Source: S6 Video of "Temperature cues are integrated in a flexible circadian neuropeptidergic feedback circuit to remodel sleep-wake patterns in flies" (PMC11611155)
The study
The authors ask how brain clock neurons of adult Drosophila handle temperature information and shape sleep and activity, using connectome maps, genetic manipulation, sleep recording and calcium imaging in living flies. Two clock neuron groups matter here: LPNs (lateral posterior neurons) and LNds (lateral dorsal neurons).

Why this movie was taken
It tests whether LNds influence LPNs. LPNs express the calcium sensor GCaMP6s (LPN-spGal4), shown in pseudocolour; no colour scale is printed, but blue appears low and red high. CsChrimson, a channel opened by red light, is driven in LNds by DvPdf-LexA. Bottom left: control carrying LexAop-CsChrimson without the LexA driver. Bottom right: fly with the driver. Dotted outlines mark LPN cell bodies. Top: a still brain drawing with green neurons, unlabelled but presumably LPNs; its dashed box probably marks the imaged region. Head-fixed flies, two-photon microscopy, about 0.9 frames per second; stimulation with a 630 nm LED. No clock or scale bar is visible in the first and last frames.

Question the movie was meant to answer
Does calcium in LPN cell bodies change when LNds are stimulated, and how does this compare with the control?

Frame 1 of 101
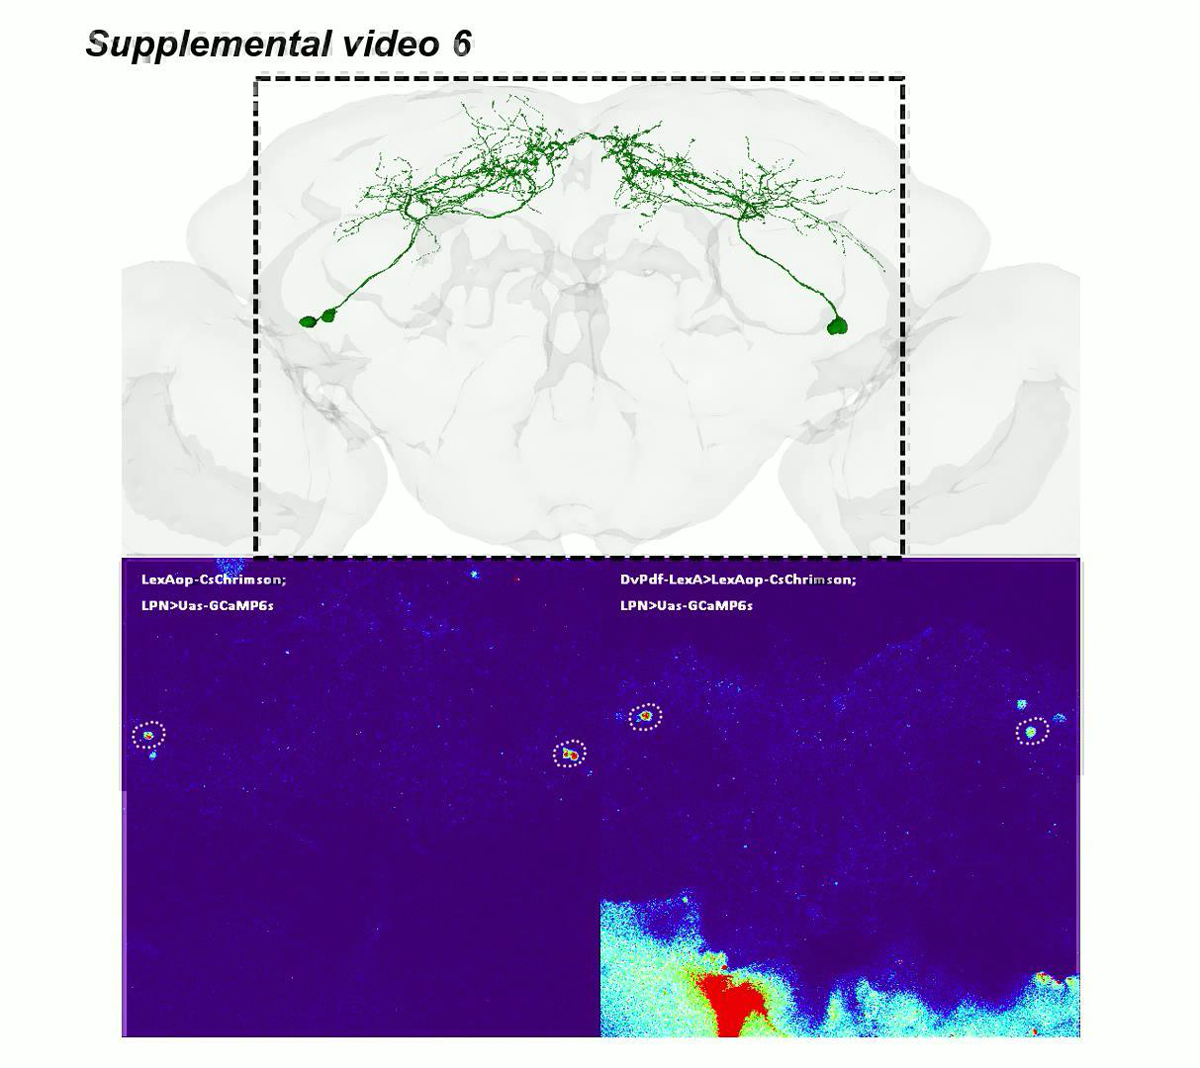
LPNs are clock neurons whose cell bodies sit laterally in each hemisphere and send neurites up to branch in the dorsal brain, where they can meet the processes of other clock cells; connectome work reports synaptic connections between LPNs and LNds (reviewed in PMC12084497). In a working network, input from partners such as LNds, by fast transmitter or neuropeptide, would shift LPN membrane voltage. Excitation would open voltage-gated calcium channels and brighten GCaMP6s, while inhibition of ongoing firing would dim it. Here red light should open CsChrimson and depolarize LNds. DvPdf drivers also label PDF-positive ventral lateral neurons, so those could contribute. The control, lacking the LexA driver, tests whether the LED alone, for example through vision, alters LPN calcium.

At this point, presumably before stimulation, outlined LPN somata in both flies already give clear GCaMP6s signal. Two touching somata are resolved on one side of the control, while one outlined soma in the driver fly is dimmer than its opposite partner. This fits some resting calcium, but expression and focal depth also set brightness, so each cell must serve as its own baseline. LPN arbors are barely visible, probably because the focal plane favours somata. The intense signal in the driver fly, on the ventral side if the image is oriented like the drawing, lies away from the drawn LPN processes and is probably autofluorescent tissue.

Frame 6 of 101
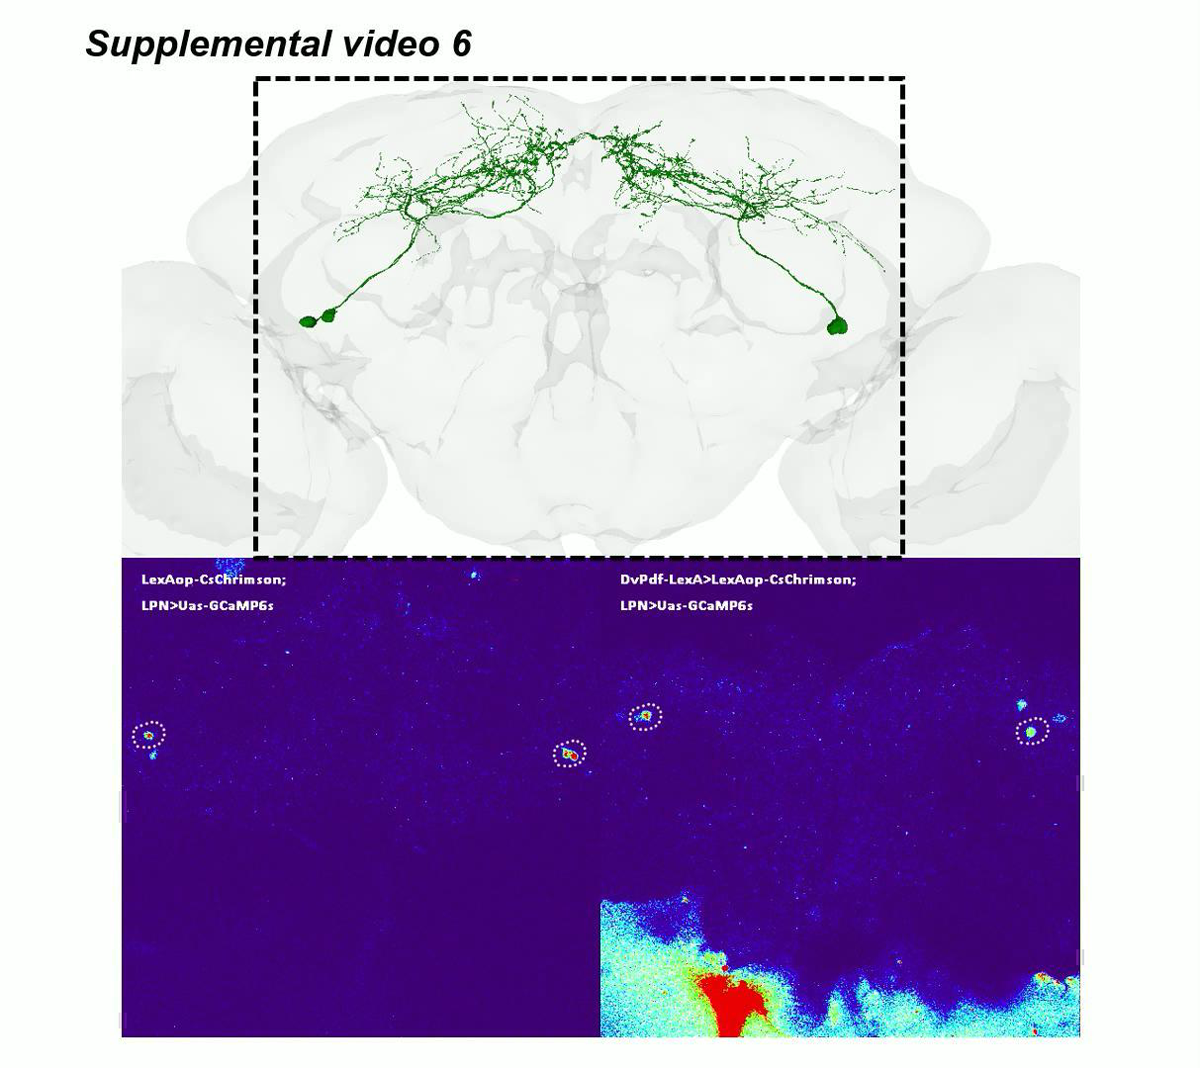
LPN calcium holds steady in both flies across a single scan step. The first five movie frames repeat one scan and frame 6 is the second, so only about 1 s has passed at 0.9 scans per second. The touching pair in the control stays bright, and the dimmer soma in the driver fly stays dimmer than its opposite partner. The brighter driver soma has a slightly smaller bright core, which sets the first measure of scan-to-scan noise.

This is consistent with calcium entry and removal being balanced in these cell bodies, without a large burst of firing. Slow tonic firing could still continue unseen, because GCaMP6s decays over about a second or more and would smooth individual spikes into a constant signal. Nothing here indicates that LNd drive has reached the LPNs, and no LED light reaches the detector, so this stretch is probably the pre-stimulus baseline. Two scans are too few to say more.

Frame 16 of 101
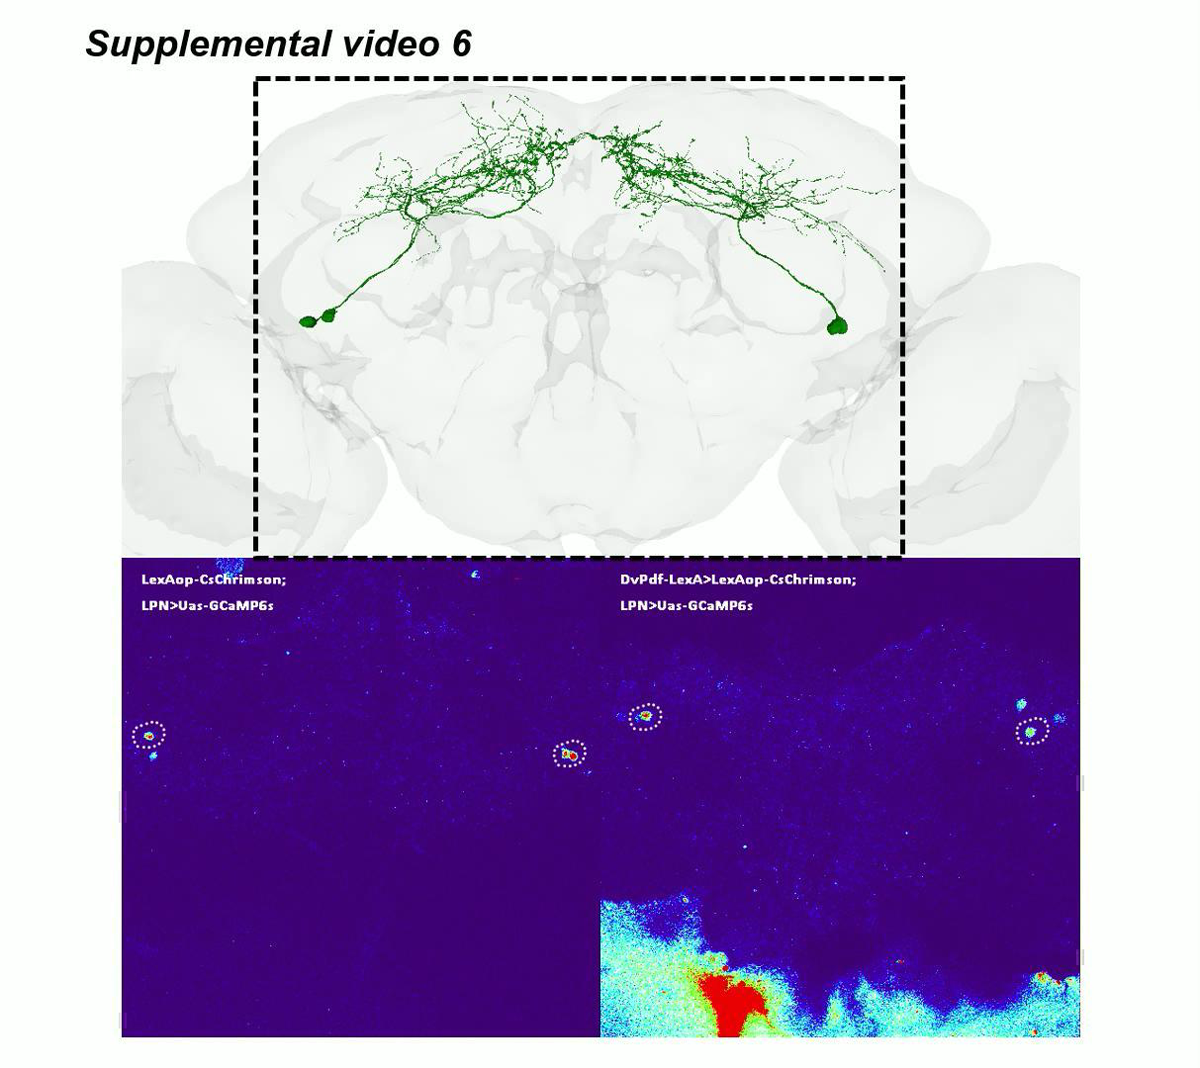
LPN calcium stays at its resting level in both flies for two more scans, about 2 s, because each scan is held for five movie frames. The outlined somata keep their GCaMP6s signal to within a few percent, and the driver fly shows no rise or fall that the control lacks.

The baseline now covers four scans, roughly 3 to 4 s, only a few times the decay of GCaMP6s. A strong burst should have appeared as a bright scan, whereas sparse or regular firing, or a brief pause between scans, could still be hidden. The somata also hold their position and show no progressive dimming, so bleaching and focus drift are small over this stretch and each cell offers a usable baseline. The bright tissue far from the somata in the driver fly is equally constant, which fits autofluorescence but does not prove it. LNds are probably not yet being stimulated, since no LED light reaches the detector.

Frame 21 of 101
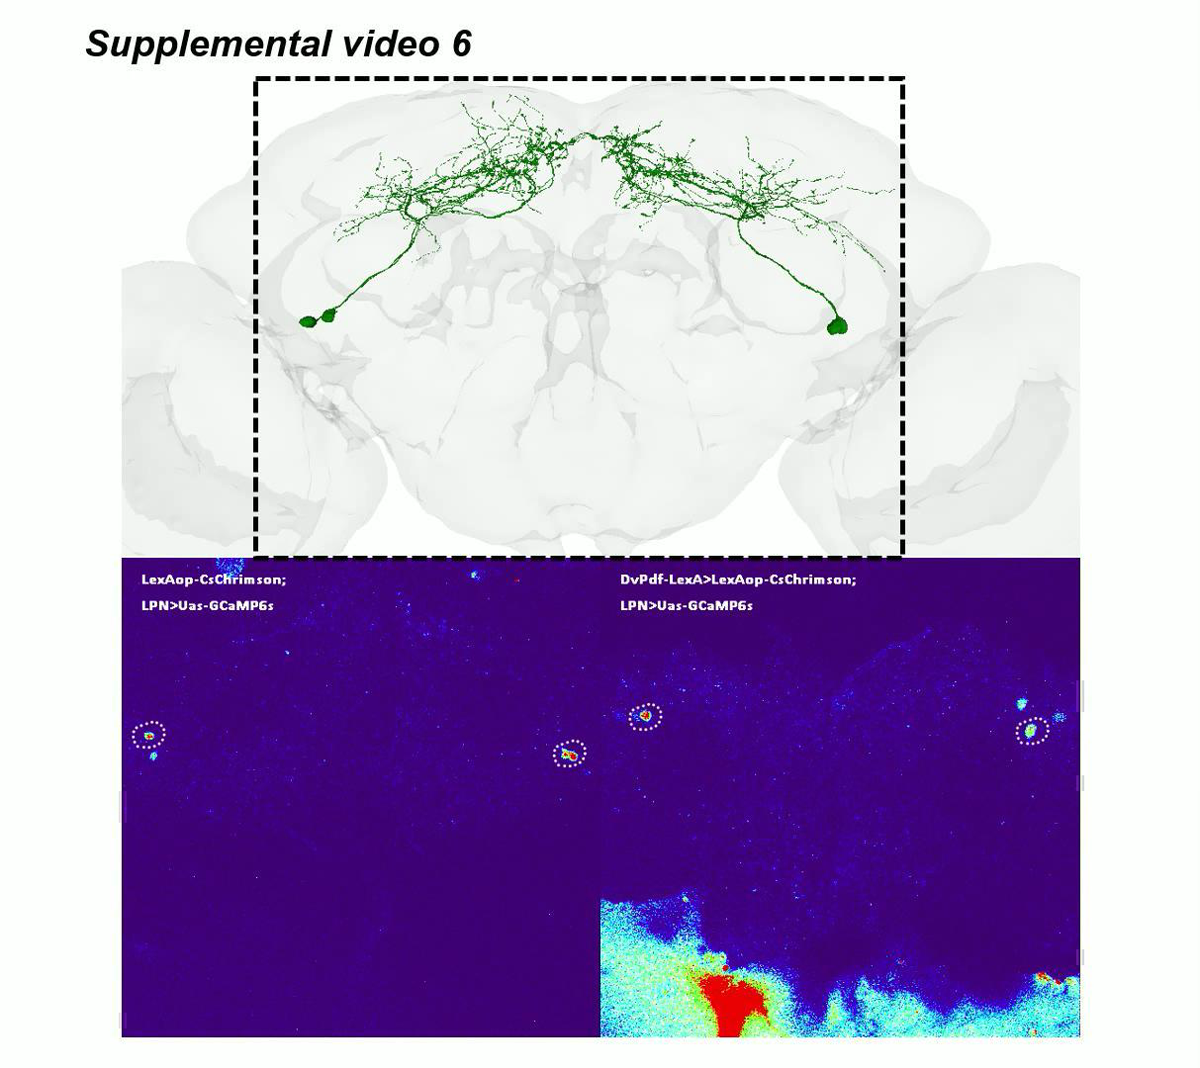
LPN calcium may be starting to rise in one hemisphere of the driver fly, but one scan is too little to call a response. The dimmer outlined soma looks fuller and brighter than in all four earlier scans, by roughly a quarter on the display scale, and the unoutlined cell beside it brightens slightly. The opposite, brighter soma is no stronger than in the first scan, and the control LPNs stay near baseline. No LED light reaches the detector yet.

A spontaneous burst of firing, or an input confined to that side, would open calcium channels in these neighbours together. A shared drive from LNds on both sides should also have raised the opposite soma.

A small movement or focus shift is a real alternative, because the dimmer soma looks longer and neighbouring cells change together, which tissue shift would also produce. The tissue around the cells is no brighter, so added background is not the cause. An increase in both hemispheres that lasts over several scans is needed to separate LNd drive from fluctuation.

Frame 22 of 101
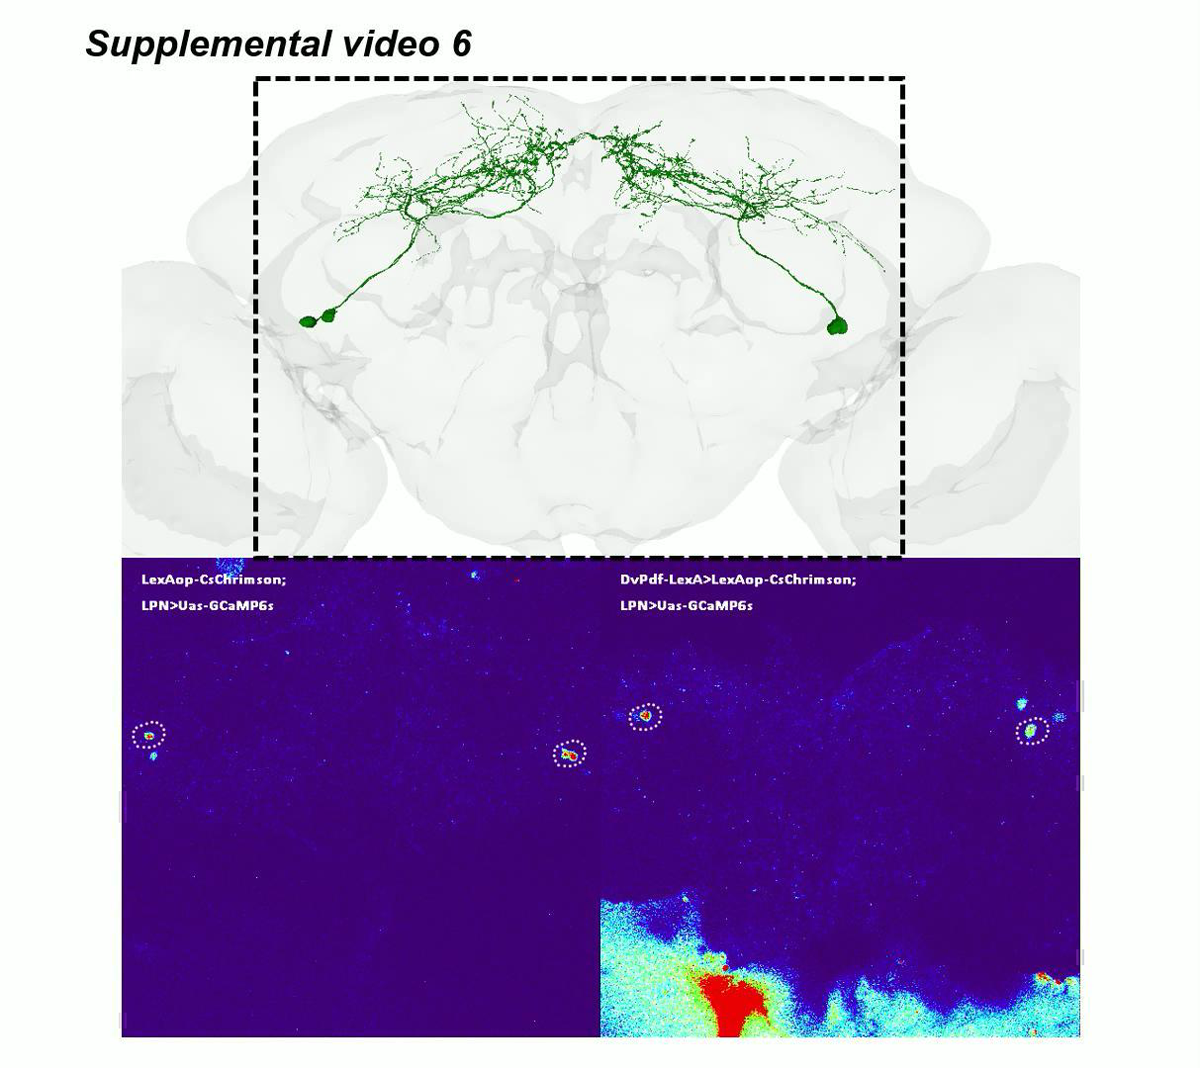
LPN calcium cannot have been sampled again here, because frame 22 holds the same scan as frame 21. Both driver somata, the control somata and the background pattern are the same apart from compression, so the fuller signal in the dimmer driver soma has been neither confirmed nor reversed.

It therefore remains a single observation in one hemisphere, made before any LED light reaches the detector. If the LPNs on that side were firing harder, continued calcium entry should keep GCaMP6s high in the next scan, because the sensor decays over about a second and sums closely spaced spikes. A return to the earlier level would instead point to noise, movement or a brief spontaneous fluctuation. For now, the LPNs as a group are best read as at or near rest.

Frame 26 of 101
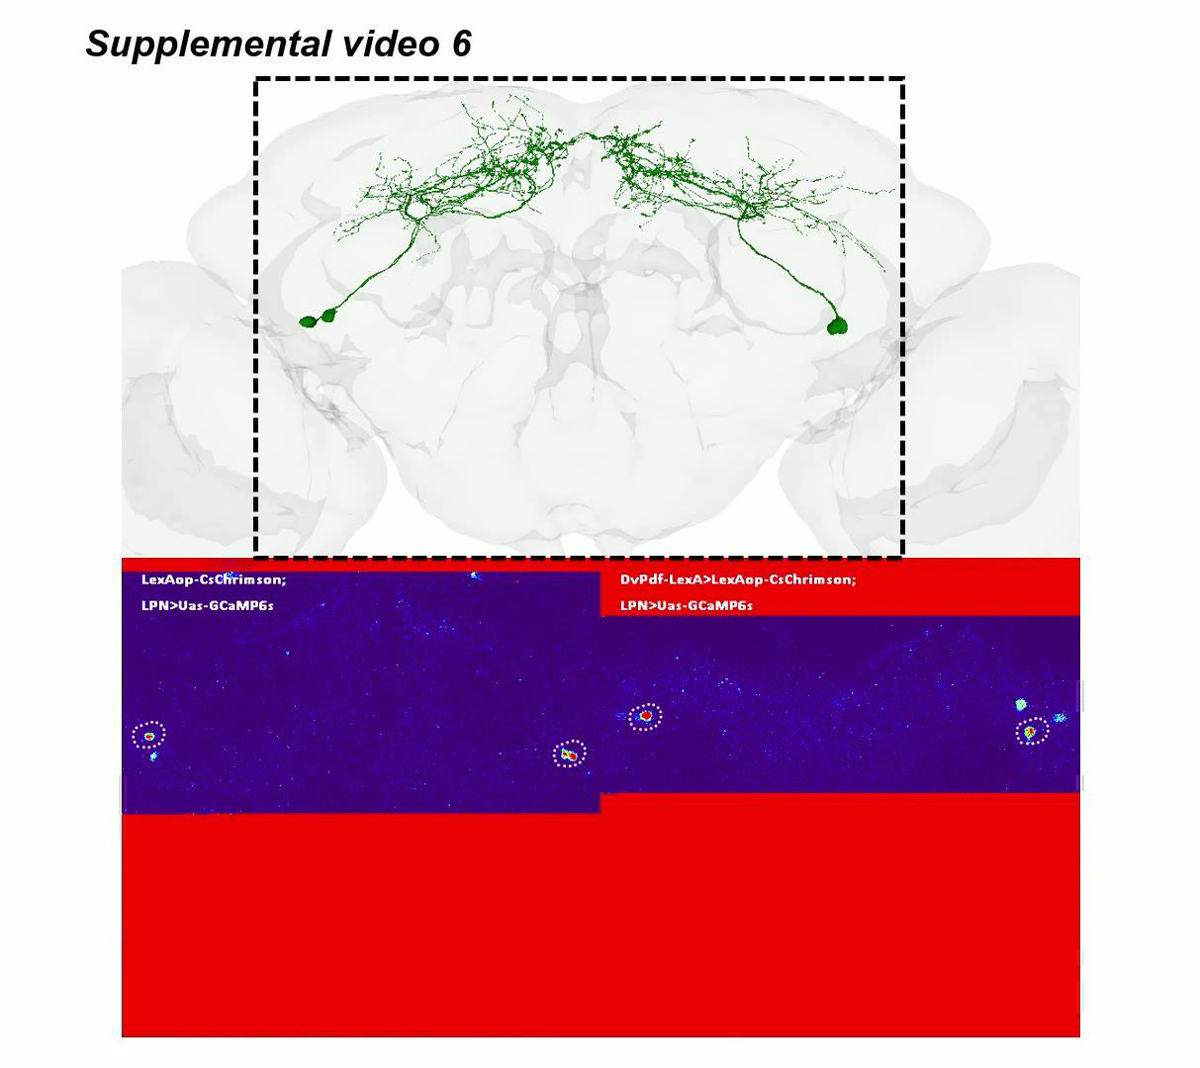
LNds are now probably being driven, and LPN calcium rises in both hemispheres of the fly that carries the LexA driver. The detector saturates across much of both fields, almost certainly because 630 nm light reaches it during part of each scan, so this signal is not calcium. It dates LED onset to the step from the previous scan, about 1 s at most, which also places the rise seen on one side at frame 21 before stimulation.

The brighter driver soma now has a top-of-range core about three times larger than in the previous scan. The dimmer one, already up, climbs further and reaches the high range at its centre, and the unoutlined cell beside it brightens too. The control somata stay near baseline under the same kind of light. The rows that contain the cells are read without LED light, and the tissue between cells is no brighter than before, so stray light is an unlikely cause. LNds exciting the LPNs, directly or through intermediates, would fit, with depolarization opening calcium channels. The LED is probably pulsed, so LNds may receive drive in bursts. The response must persist in later scans to be secure.

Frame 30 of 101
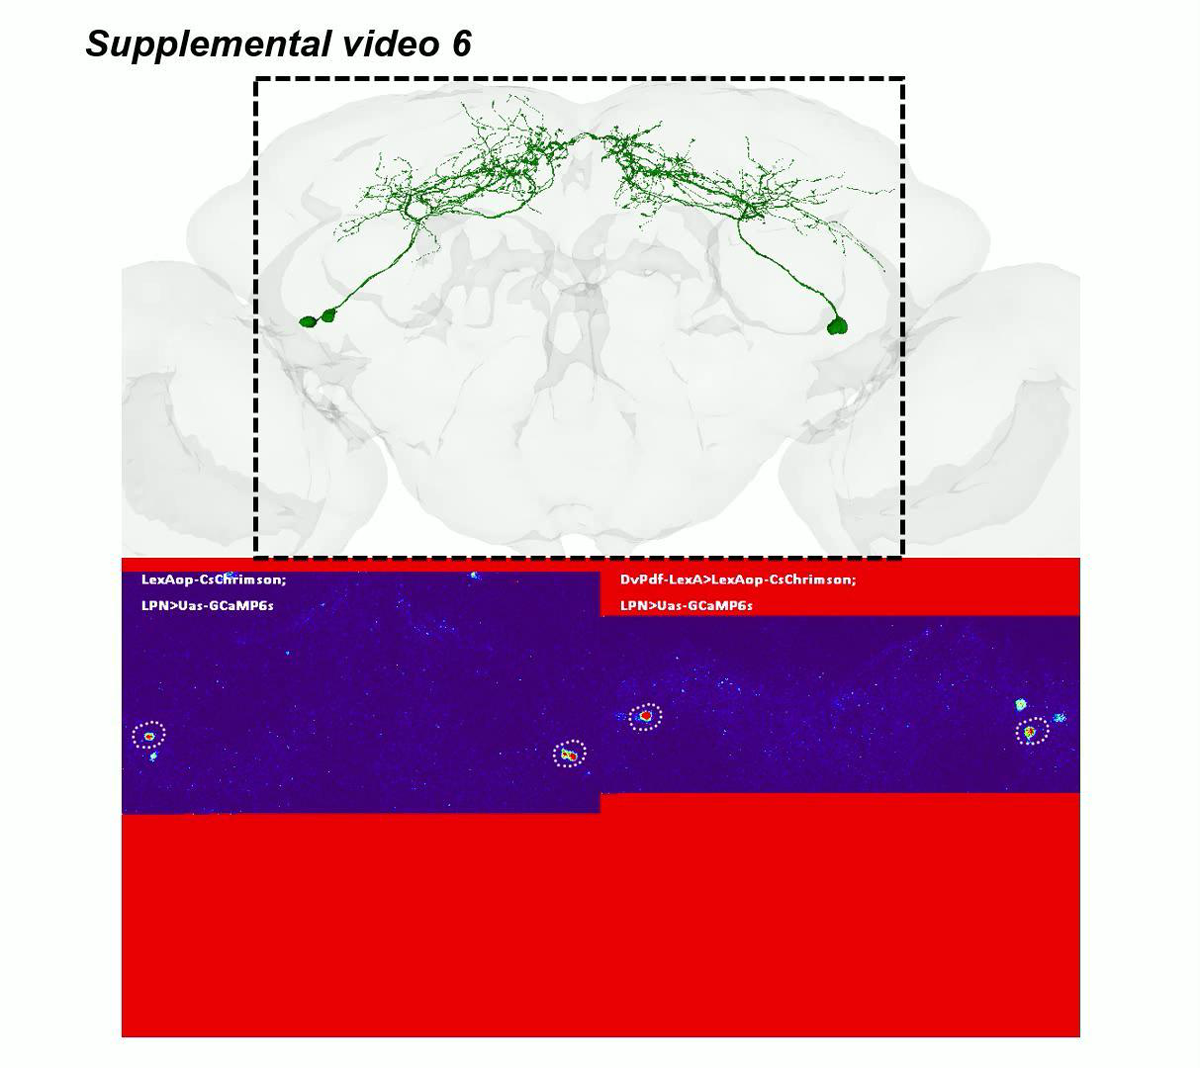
LPN calcium is not sampled again here, because frames 26 to 30 hold the same first stimulated scan. The unchanged light-saturated zones and the unchanged somata are therefore one observation, not a plateau lasting several seconds.

That one scan already shows both outlined driver somata, and the unoutlined cell beside the dimmer one, above every earlier scan, while the control LPNs stay near their own baseline. It would fit net excitation of LPNs by LNds that reaches the cell bodies within about a second of light onset. It cannot yet show whether calcium is still climbing, because GCaMP6s rises slowly and sums closely spaced spikes, nor whether the effect lasts. The enlarged core of the brighter soma sits at the top of the display range, so further growth there would be hard to see. The dimmer soma has more room to report it.

